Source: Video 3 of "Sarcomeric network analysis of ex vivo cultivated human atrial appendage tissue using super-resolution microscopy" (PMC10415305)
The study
The authors cut living slices, 250 µm thick, from left atrial appendages removed during heart surgery from patients with atrial fibrillation. They keep the slices on semi-porous inserts at an air-liquid interface for up to 10 days, without electrical or mechanical stimulation, and follow metabolic activity, sarcomere organisation and gene expression.

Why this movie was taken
It accompanies the metabolic assay and records a slice at day 5 of culture after MTT was added to the medium. MTT is a soluble, colourless salt that living cells convert into insoluble purple formazan, which stays in the cytoplasm. The assay incubation lasts 4 h; the moment of filming within it is not stated. Single greyscale bright-field view, no fluorescent marker; how much of the darkness is formazan and how much is tissue thickness is not stated. Scale bar 100 µm. No clock is printed and the frame interval is not given; about half of the file's frames are duplicates.

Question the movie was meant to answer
What, if anything, does the unstimulated tissue do at this stage of culture in the presence of MTT, and where in the field?

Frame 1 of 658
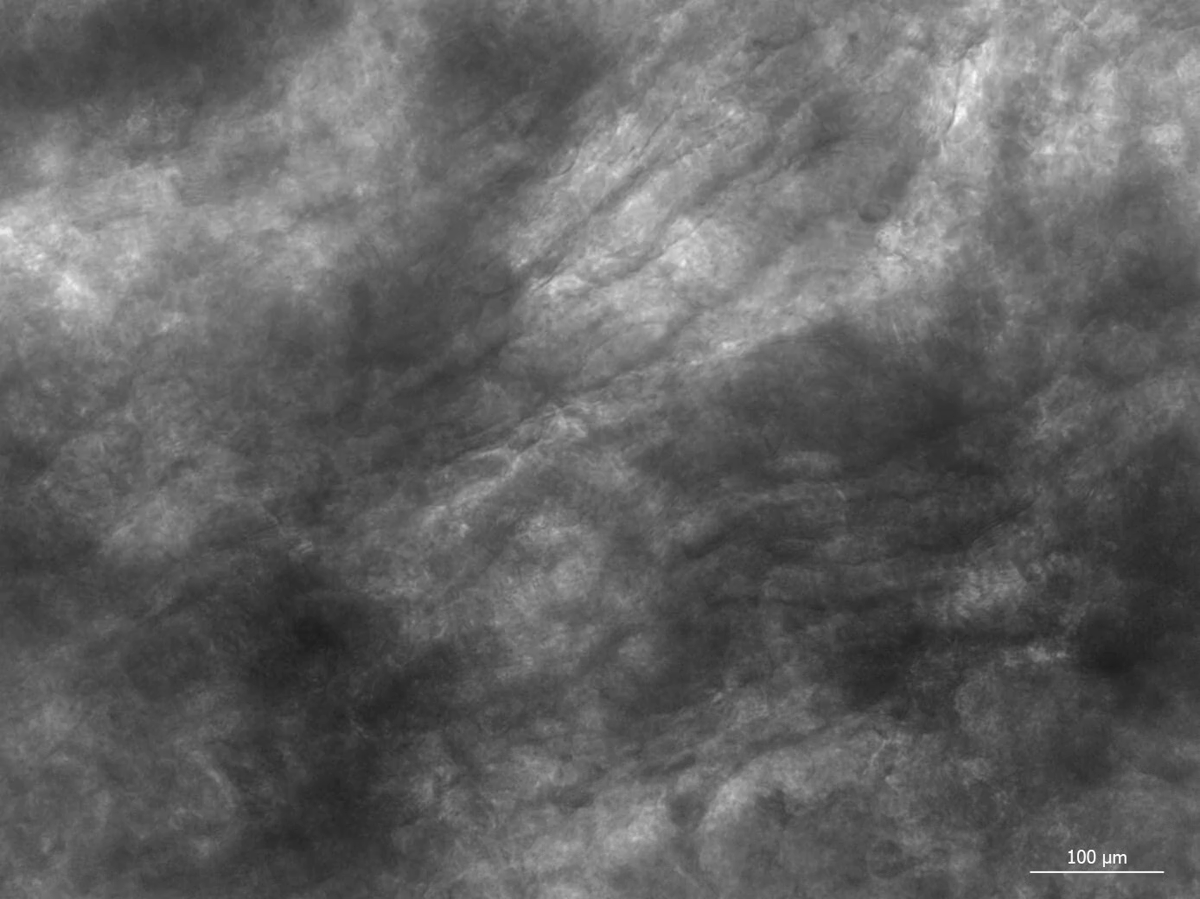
This is a slice of living human atrial wall, in which cardiomyocytes are joined end to end into branching bundles, with fibroblasts, vessels and collagen between them. In the heart, each beat arrives from the sinus node. Current spreads through gap junctions, calcium enters and triggers further release from the sarcoplasmic reticulum, and the sarcomeres shorten using ATP supplied by densely packed mitochondria. Working atrial muscle normally waits for that signal, so any contraction here, without pacing, would have to start within the slice, from spontaneous depolarisation or calcium release. Atrial fibrillation commonly leaves scar between bundles, which could confine such activity to patches.

MTT tests a different capacity: cells with active NAD(P)H-dependent reductases, many of them mitochondrial, turn it into formazan. Filming during the assay asks whether tissue exposed to MTT can also still move.

At day 5 the slice keeps an aligned fibrous architecture: long, roughly parallel strands run obliquely through a lighter area, and denser tissue beside it contains strands lying at another angle. The dark patches may be formazan-loaded cells, thicker or overlapping muscle, or both, so they do not by themselves map viability. Preserved alignment does not prove that the myocytes are excitable, and a single frame cannot show whether they contract.

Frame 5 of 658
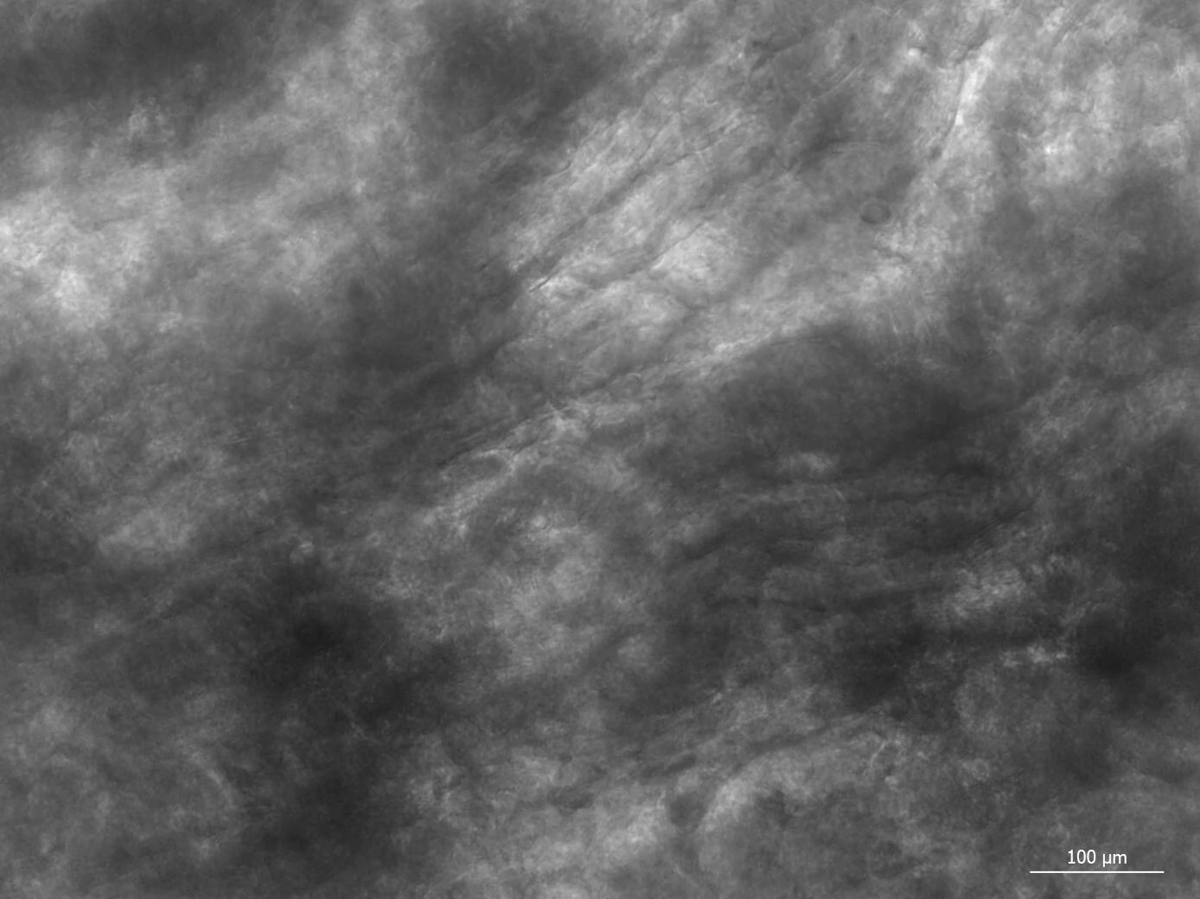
The slice is moving, and the simplest explanation is that some atrial myocytes are shortening, or relaxing from an earlier shortening, without pacing. The tissue changes most beside the light strand area: a pale strand shifts and sharpens, neighbouring fibres change, and a small oval body goes from a flattened smudge to a clear outline while barely moving sideways. That suggests tissue is also being tilted or carried through the focal plane, as contracting muscle beneath or alongside would do.

The lower tissue moves too: it keeps its texture but slides by roughly 0.5 to 1 µm, away from the strands. Much of the far-side tissue shifts in other directions, so one rigid slide of the whole slice does not explain the motion. A local fluid disturbance could still do this, and a beat should recur. If this is one, calcium release is probably driving cross-bridges in some myocytes, with stiffer or inactive tissue pulled passively. Formazan build-up would darken cells gradually, not rearrange strands.

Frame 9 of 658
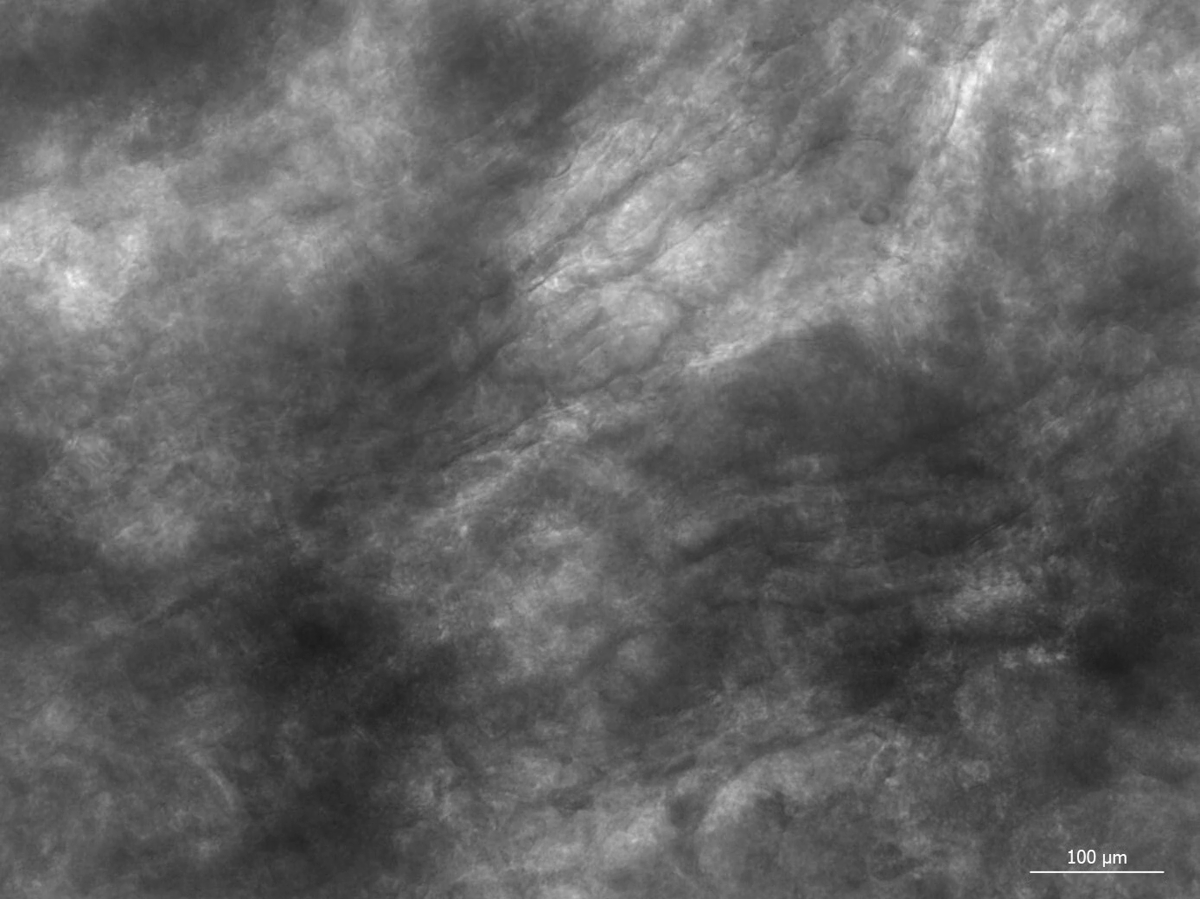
The movement involves more than the strand area: tissue on its far side, away from the denser muscle with differently angled strands, is also deforming, and the lower tissue is being displaced. On the far side, fine texture changes and a small bright body fades from view, while within the light area the strands and rounded outlines between them sharpen. The lower tissue near the denser muscle slides about another micrometre away from the strands with its texture intact, which is why it looks still by eye. The far side does not follow the same path, so the slice is deforming rather than sliding as one piece.

In the strands and far side much of the change is tissue passing through focus, so it shows movement but not how much any myocyte shortened. A group of myocytes probably pulls or releases its surroundings, with collagen carrying the strain to passive neighbours; the moving area can therefore exceed the active one. These frames cannot separate contraction from relaxation, and no repeat of an earlier position yet establishes a beat.

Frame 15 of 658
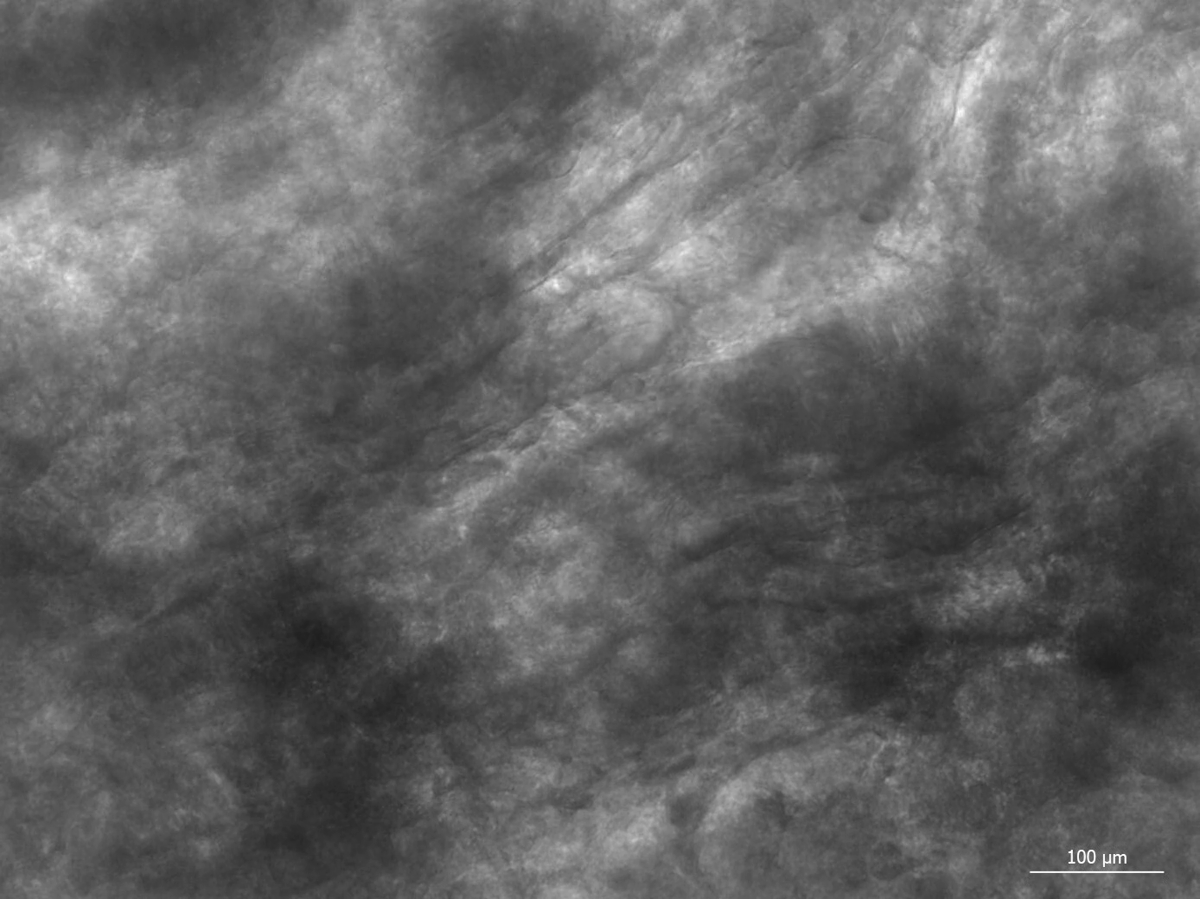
The lower tissue and the strands are partly reversing their earlier displacement, as expected if myocytes shorten and then let go. The lower tissue slides back by roughly half a micrometre, and the oval body loses its sharp outline and returns to a flattened smudge close to its original place, mainly late in the interval. This out-and-back movement favours contraction and recoil over one-way drift, but one reversal does not establish a rhythm.

The tissue is not simply rewinding. While the oval blurs, the rounded loop between the strands becomes clearer, and on the far side a bright patch shifts slightly outward and a short dark cleft appears. Patches may be active at different times, stretched collagen and passive cells may be settling more slowly, or structures at different depths may meet the focal plane at different moments. If myocytes are relaxing, calcium is probably being pumped back into the sarcoplasmic reticulum, freeing cross-bridges while elastic titin and matrix restore length; none of this is visible directly.

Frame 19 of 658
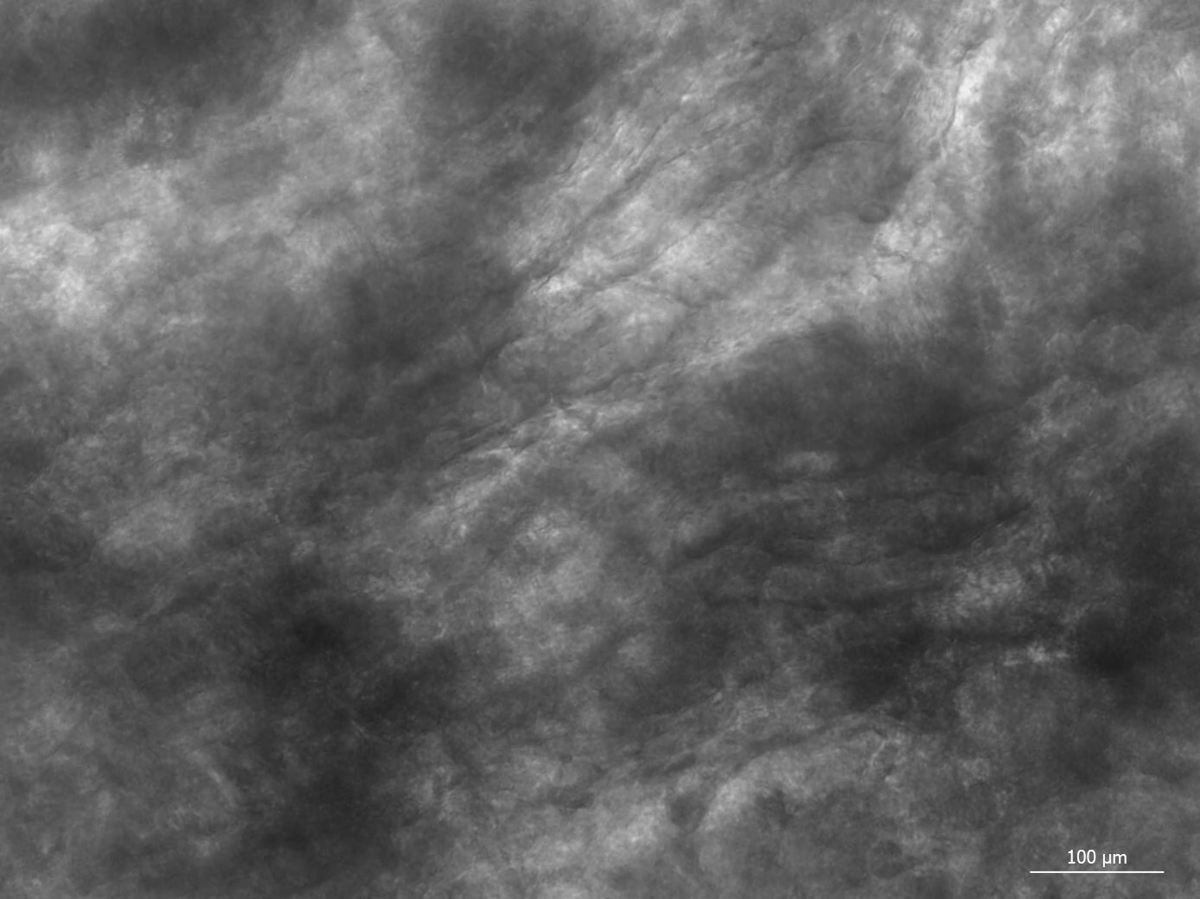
The lower tissue and denser muscle complete their return: they slide back about another micrometre and end close to where the recording began. One out-and-back excursion over about 18 frames is what a single contraction and relaxation would produce, probably as cross-bridges release and elastic titin and collagen restore length.

The light strand area does not return with them. The rounded loop between the strands fades, a small round body beside the denser muscle becomes hard to see, and thin fibres across the light area become clearer. The oval body stays in place but is reduced to a dark lower rim, so tilt or movement in depth is still a large part of what shows. Fine texture on the far side also changes. Because strands and far side reach a new configuration while the lower tissue goes back to its old one, different groups may be at different phases, or the strands may be slower to recoil. A regular beat is not established.

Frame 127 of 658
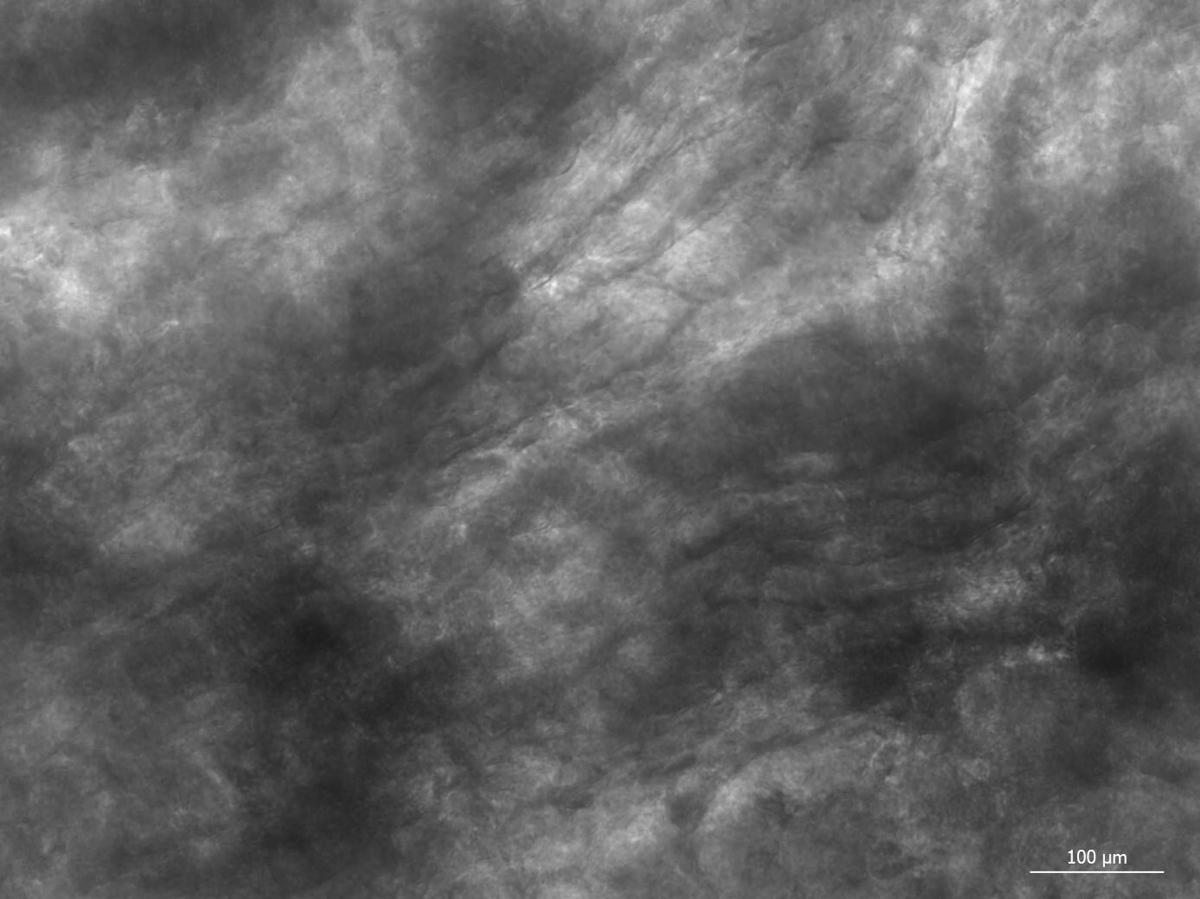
Atrial myocytes have probably kept contracting and relaxing without pacing across this interval. The oval body sharpens and blurs about six times since the last view, every 14 to 20 frames, so the tissue has a preferred but uneven cycle. The arched line over the oval sharpens and fades, the bright spot on the far side comes and goes, and the rounded outlines between the strands are visible again. That recurrence makes a single viscoelastic recoil or a single fluid disturbance unlikely. Successive returns differ in detail, so one pacemaking source remains unproven.

The light strand area and its far side change most, but the lower tissue is also rocking back and forth by a little under a micrometre. The whole view is about 1% dimmer, too evenly to credit to formazan. The active myocytes must still be making enough ATP to detach cross-bridges and pump calcium back into the sarcoplasmic reticulum. In other studies, spontaneous calcium release from this store is increased in human atrial fibrillation [PMC7947344] and can trigger depolarisation; that is a plausible trigger here, but not one this movie can test.

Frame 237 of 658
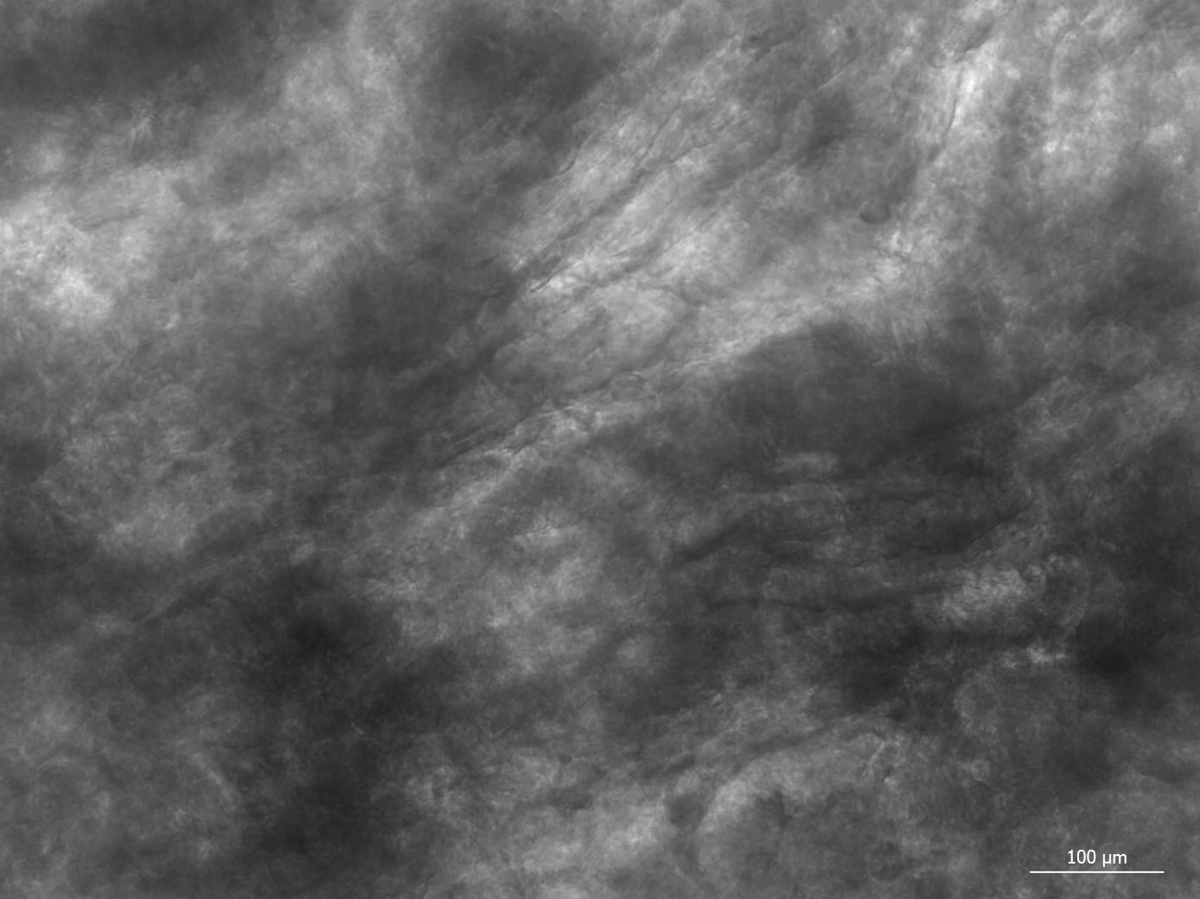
The slice is still moving in recurring cycles, about seven since the last view, so the active myocytes have neither tired nor fallen silent. In the latest cycle, a bright point at the lower end of the strand bundle comes into focus, holds briefly, then fades as the strands shift. The rounded outline in the light area becomes clearer again afterwards. The lower tissue returns closer to its earlier arrangement over a cycle than the strands do, so each beat leaves the strands in a somewhat different configuration. Self-initiated excitation explains such repetition best, though the movie cannot locate its source or show that every cycle is equally strong.

The tissue keeps its architecture: strands retain their course, the lower tissue rocks by about a micrometre around the same place, and there is no clear lasting shortening or contracture. Calcium removal and ATP supply are therefore probably still adequate for relaxation despite MTT exposure. The view continues to dim slowly, light and dark areas alike. Formazan could contribute, but so could the lamp or camera, and no dark patch stands out as newly stained.

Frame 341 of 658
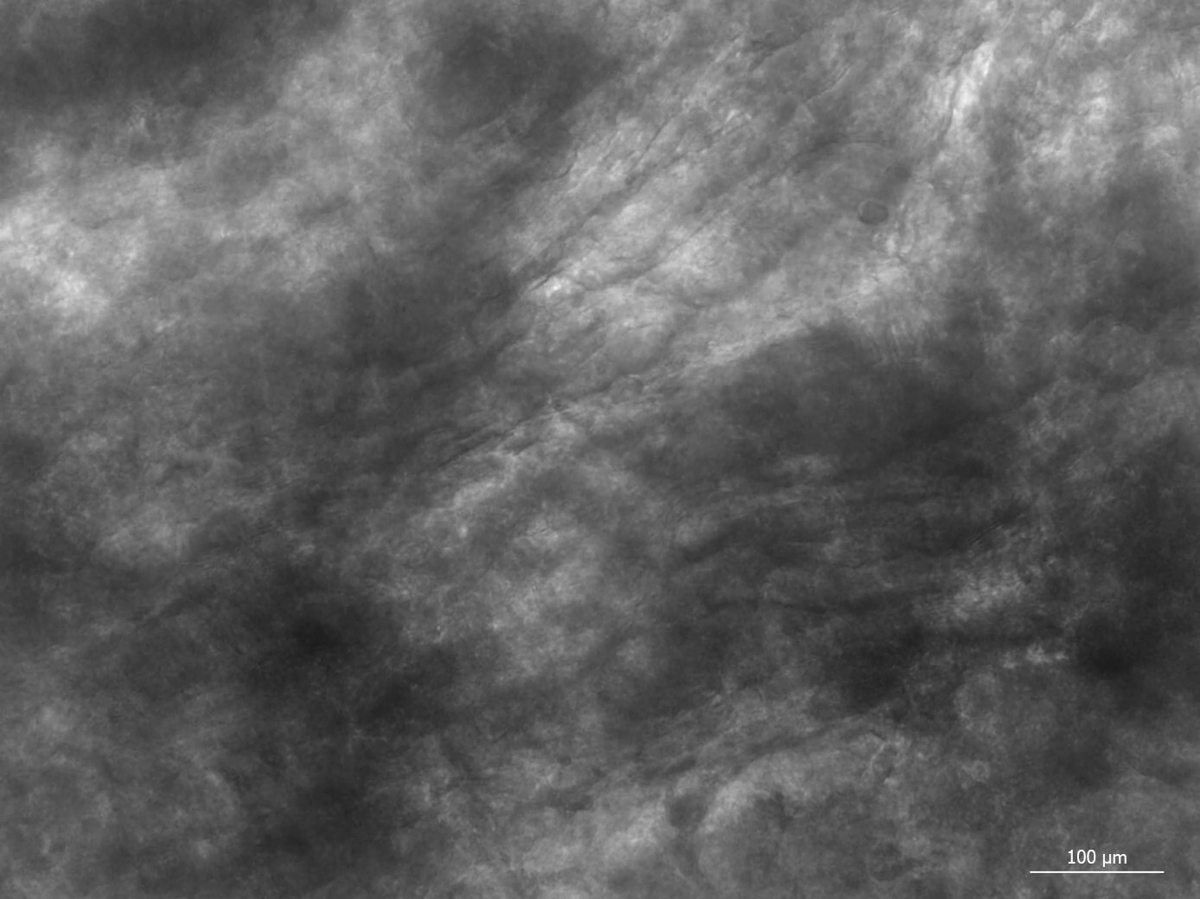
The unstimulated myocytes are still contracting and relaxing, about six more cycles on, and the latest one can be followed from start to finish. The lower tissue leaves its position, reaches its most different configuration at mid-cycle, and comes back some 18 frames after it started. The strands do much the same but recover only partly. On the far side a small bright speck leaves focus, stays lost through mid-cycle, then returns close to its original place and starts to fade again, while the tissue around it does not regain its earlier texture.

These regions share a similar cycle length, but this does not show that they fire together. The lower tissue moves nearly as one sheet, whereas strands and far side keep no fixed timing relative to it. One coupled source with uneven mechanical spread, or several patches of similar rate, would both fit. The far side may be active muscle or tethered tissue: its large focus changes show displacement, not where excitation begins. With strands keeping their course and no lasting shortening, relaxation is probably still complete enough to avoid contracture.

